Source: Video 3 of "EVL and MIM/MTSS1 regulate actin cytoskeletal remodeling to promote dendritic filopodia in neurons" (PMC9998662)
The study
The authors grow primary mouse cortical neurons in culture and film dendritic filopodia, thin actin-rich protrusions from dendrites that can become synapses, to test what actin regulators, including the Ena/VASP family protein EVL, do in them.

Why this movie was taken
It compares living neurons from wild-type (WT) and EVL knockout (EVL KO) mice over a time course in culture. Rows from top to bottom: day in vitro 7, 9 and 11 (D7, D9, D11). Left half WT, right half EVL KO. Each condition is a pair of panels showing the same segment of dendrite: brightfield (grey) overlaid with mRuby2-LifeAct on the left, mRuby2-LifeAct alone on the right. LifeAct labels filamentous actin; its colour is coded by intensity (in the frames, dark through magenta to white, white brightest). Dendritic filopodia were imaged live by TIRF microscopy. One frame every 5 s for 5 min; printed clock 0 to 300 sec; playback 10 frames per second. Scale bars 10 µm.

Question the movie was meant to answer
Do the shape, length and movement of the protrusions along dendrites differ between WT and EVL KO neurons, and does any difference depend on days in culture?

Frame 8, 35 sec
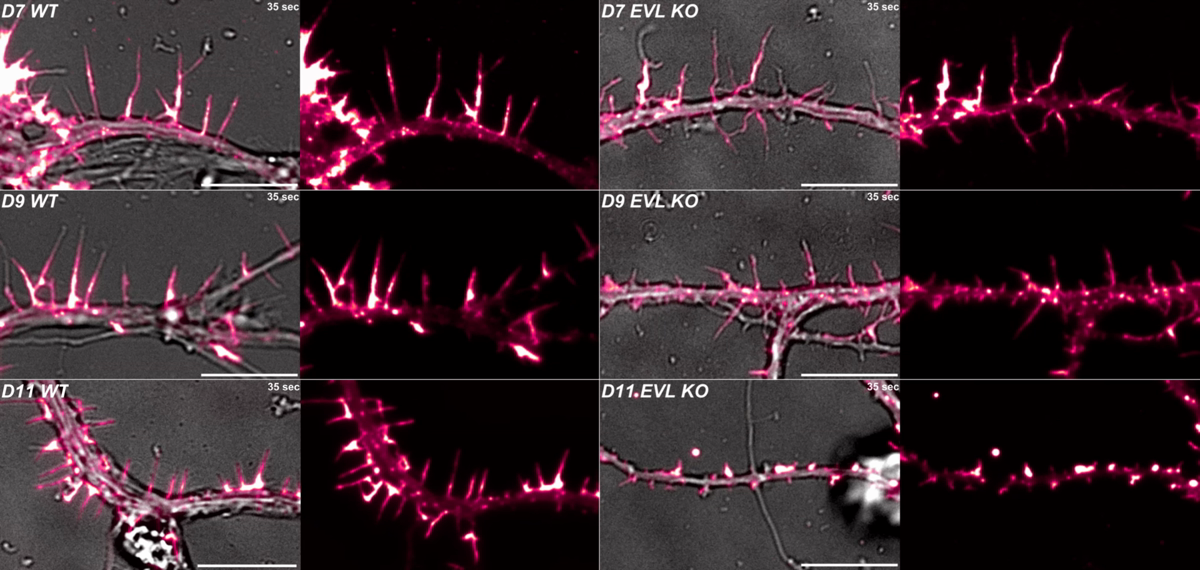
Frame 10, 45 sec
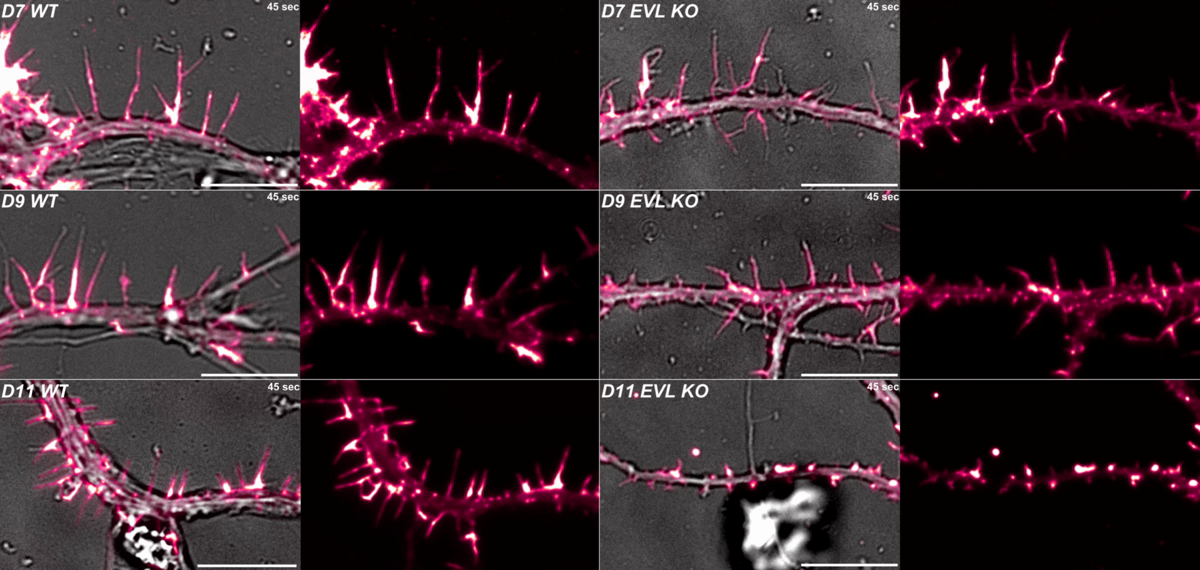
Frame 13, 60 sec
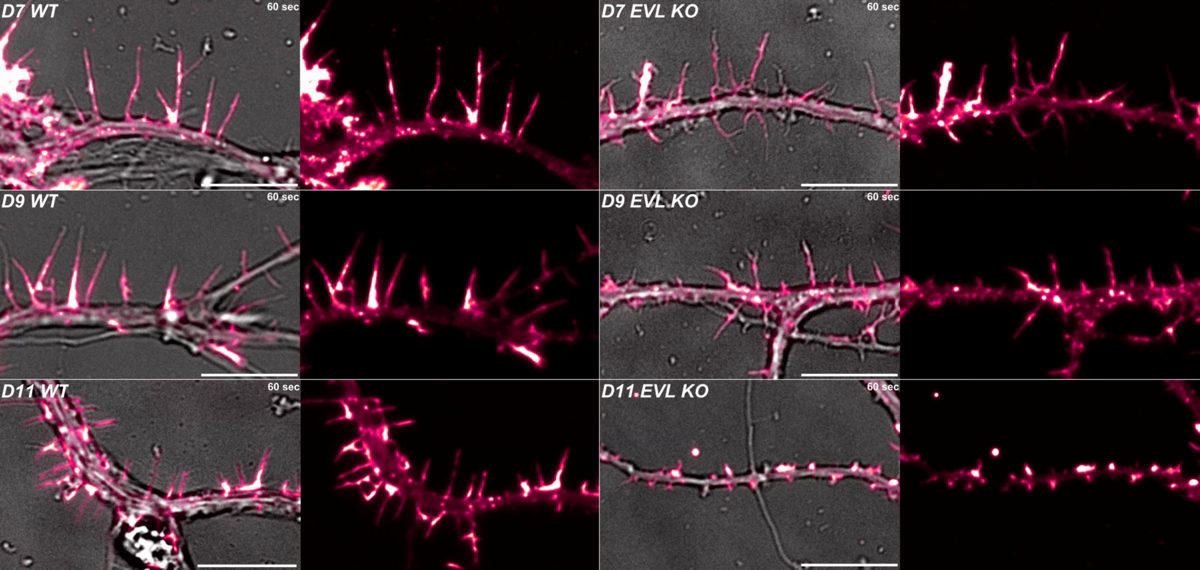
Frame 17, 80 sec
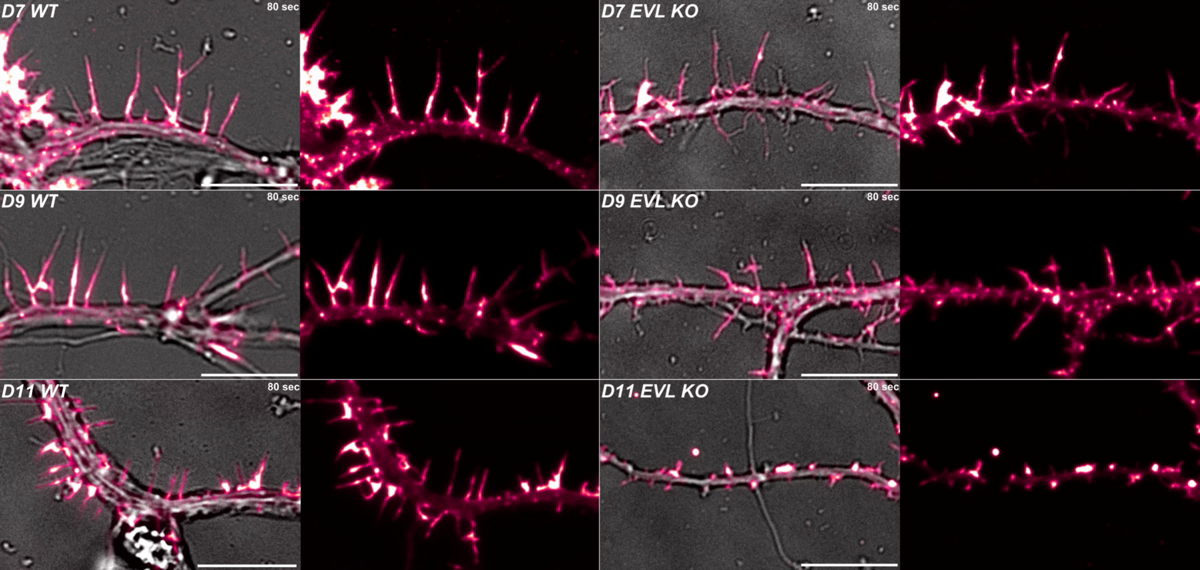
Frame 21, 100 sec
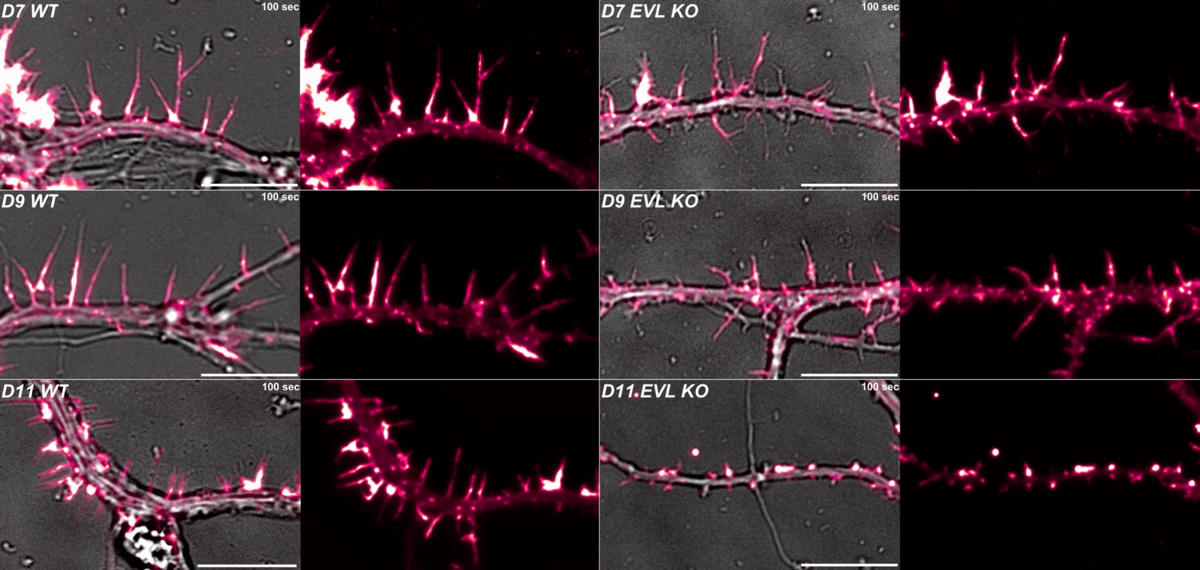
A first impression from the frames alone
A discrete actin packet forms mid-shaft, slides to the base and vanishes. Seen: LifeAct gathers into a knob partway up a dim shaft, stretches into a streak, descends to the lower shaft and is gone by about 100 s, while the thin shaft stands. Established: retrograde flow normally carries the whole bundle. Here the signal is a compact packet on a sparse shaft, as if filaments assembled or bundled locally away from the tip, travelled as a unit and were disassembled near the base. A sliding coil or fold, or a travelling contact with the glass, could look similar. Loss of the packet without collapse suggests that a small residual bundle can hold the shaft.

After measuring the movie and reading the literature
An actin lump slides with a visible bulge
In one thin protrusion of a nerve cell, a bright actin lump slides to the base and fades, but a small side bulge of the protrusion itself slides down with it at about the same speed, so this was not simply a packet of actin moving along an unchanged shaft; what the bulge is and what moves it are untested.

What is missing comes first. The identity of the bulge, the motor and actin assembly are untested: this filopodium has no membrane marker, z-stack or actin speckles, intensities pass through a display LUT, and myosin inhibition (Video 9) was not examined. No calls remain.

A dendritic filopodium is a thin finger of membrane filled with actin. The first reader saw a compact LifeAct packet form mid-shaft in a D9 wild-type filopodium, slide to the base and vanish while the shaft stood.

The sliding signal is real. Its peak moves from y 278 to 296 between frames 7 and 16, about 2.5 um/min, and display signal rises about sevenfold before falling. Drift, repeated frames and panel-wide brightening do not explain it. It does not vanish entirely: signal stays above its start, and re-forms at the base from frame 23.

The shaft is not unchanged. Subtracting LifeAct from the overlay leaves a one-sided brightfield nodule, measurable from frame 6, one frame before the knob, that moves down at 2.75 um/min. At frames 10-13 the shaft bows one way and a spike or loop projects the other, within the LifeAct outline. The test missed frame 8, and bright LifeAct hides the end of the journey.

How general is this? Of four packet events examined closely in brightfield, in three selected filopodia, two show a sustained travelling deformation: this one, and an EVL knockout filopodium whose tip forks and whose side branch moves down with an actin knob at the junction, judged by eye. Two do not: a second packet on the same shaft, and a neighbour. In Video 2, one clear case in seven EGFP-alone filopodia shows a volume lump leaving the tip, but it jumps to a bump that already stood at the base, and near-clipped LifeAct does not track it. In Video 1, none of nine shows a bulge, by an unvalidated test. So packets occur with and without bulges.

For the target's first event I favour a bud, branch node or buckle moving rearward (about 0.65). Bud and buckle cannot be separated. Approach to the glass may add to the TIRF brightness. Retrograde flow as the motor is inferred from the paper's statement that myosin-II promotes rearward flow.

The two figures linked to this movie, Fig 4 and Fig S5, plot length and speed, not shaft intensity; Figs 3 and 8 show ordinary inward kymograph streaks. The nearest paper opened reports buckling and rearward bead transport in other filopodia. What is left as new is one measured case, and one by eye, in dendritic filopodia.

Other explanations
Bud/branch node (about 0.35) and buckle/coil (about 0.30) are the two forms of the best explanation and cannot be separated here. Bud: starts one-sided on a straight shaft (frames 5-7); a true side branch is seen in the KO filopodium. Buckle: the shaft bows both ways and may loop at frames 10-13; buckling is published.
Pure actin packet on the shaft, as first read (about 0.15). For: packets without nodules exist (second target event, neighbour), and inward LifeAct streaks are common; display signal grows in transit. Against: the moving brightfield bulge, close to the first reader's own refuting test.
TIRF height change, a bent segment nearing the glass (about 0.13 as sole cause of the brightness; may contribute to any case). For: distal shaft visible in brightfield but dim in LifeAct; authors admit TIRF misses distal structures; a rise in EGFP in Video 2 would also fit it. Against: a change of height alone need not give a lateral nodule moving along the shaft in brightfield.
Debris or a passing particle (about 0.05). Against: LifeAct outlines the shape. Fluorescence bleed into the brightfield subtraction is unlikely for frames 6-9, where LifeAct is too dim to add much green.
Drift or repeated frames (about 0.02): against, checks.

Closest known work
Nearest: PMC8960877 (passages read). Filopodia buckle, coil and rotate, and a side-bound bead moves to the cell body at 150 +- 131 nm/s, consistent with retrograde flow. Same: deformations of the shaft and rearward carriage; the target's about 45 nm/s lies within that broad spread. Differs: mostly non-neuronal cells and pulled tethers. Left as new: one dendritic filopodium in which a brightfield nodule and a LifeAct packet are measured moving together, plus one knockout example by eye.
PMC9068697 (passages read): growth-cone filopodia with kinks and waves running down the cofilin-rich base. Differs: growth cone, cofilin waves.
PMC2639383 (passages read): dynamic Arp2/3 and actin patches in fibroblast filopodia. Differs: cell type; no sliding branch in passages read.
PMC4559444 (passages read): actin patches that seed filopodia from dendrites, not packets within one.
PMC9998662 (source): rearward actin flow.
PMC2910478 (abstract opening only): nonuniform actin-binding proteins along filopodia.
Marchenko 2017 and Tatavarty 2012, cited by the source for retrograde flow in these protrusions, were not found or opened and may be closer.

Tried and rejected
Drift, duplicate frames and panel-wide brightness change. Packet on an unchanged shaft, for the first target event.
Negatives and failures: second target packet without nodule; neighbouring D9 WT filopodium with at most a one-frame nodule; no bulge in 9 Video 1 filopodia, by a maximum-projection kymograph that is weak for lateral bumps and was not validated there, so not proof of absence; 6 of 7 EGFP-alone filopodia in Video 2 without a clear tip-to-base lump, one of them (g1) ambiguous.
Withdrawn from my first draft: that three filopodia show the same thing; that LifeAct visibly travels with EGFP in Video 2; that the EVL KO example shows EVL is not required in general; that the nodule delivers the later basal side protrusion.
The first printed Video 2 speed (6.1 um/min) used a 113-px text row; the 159-px bar in the same call gives 4.3 um/min, from a stepwise track that ends on an existing bump, so it is not relied on. LA columns of a check discarded. Videos 5 and 7 not measured.

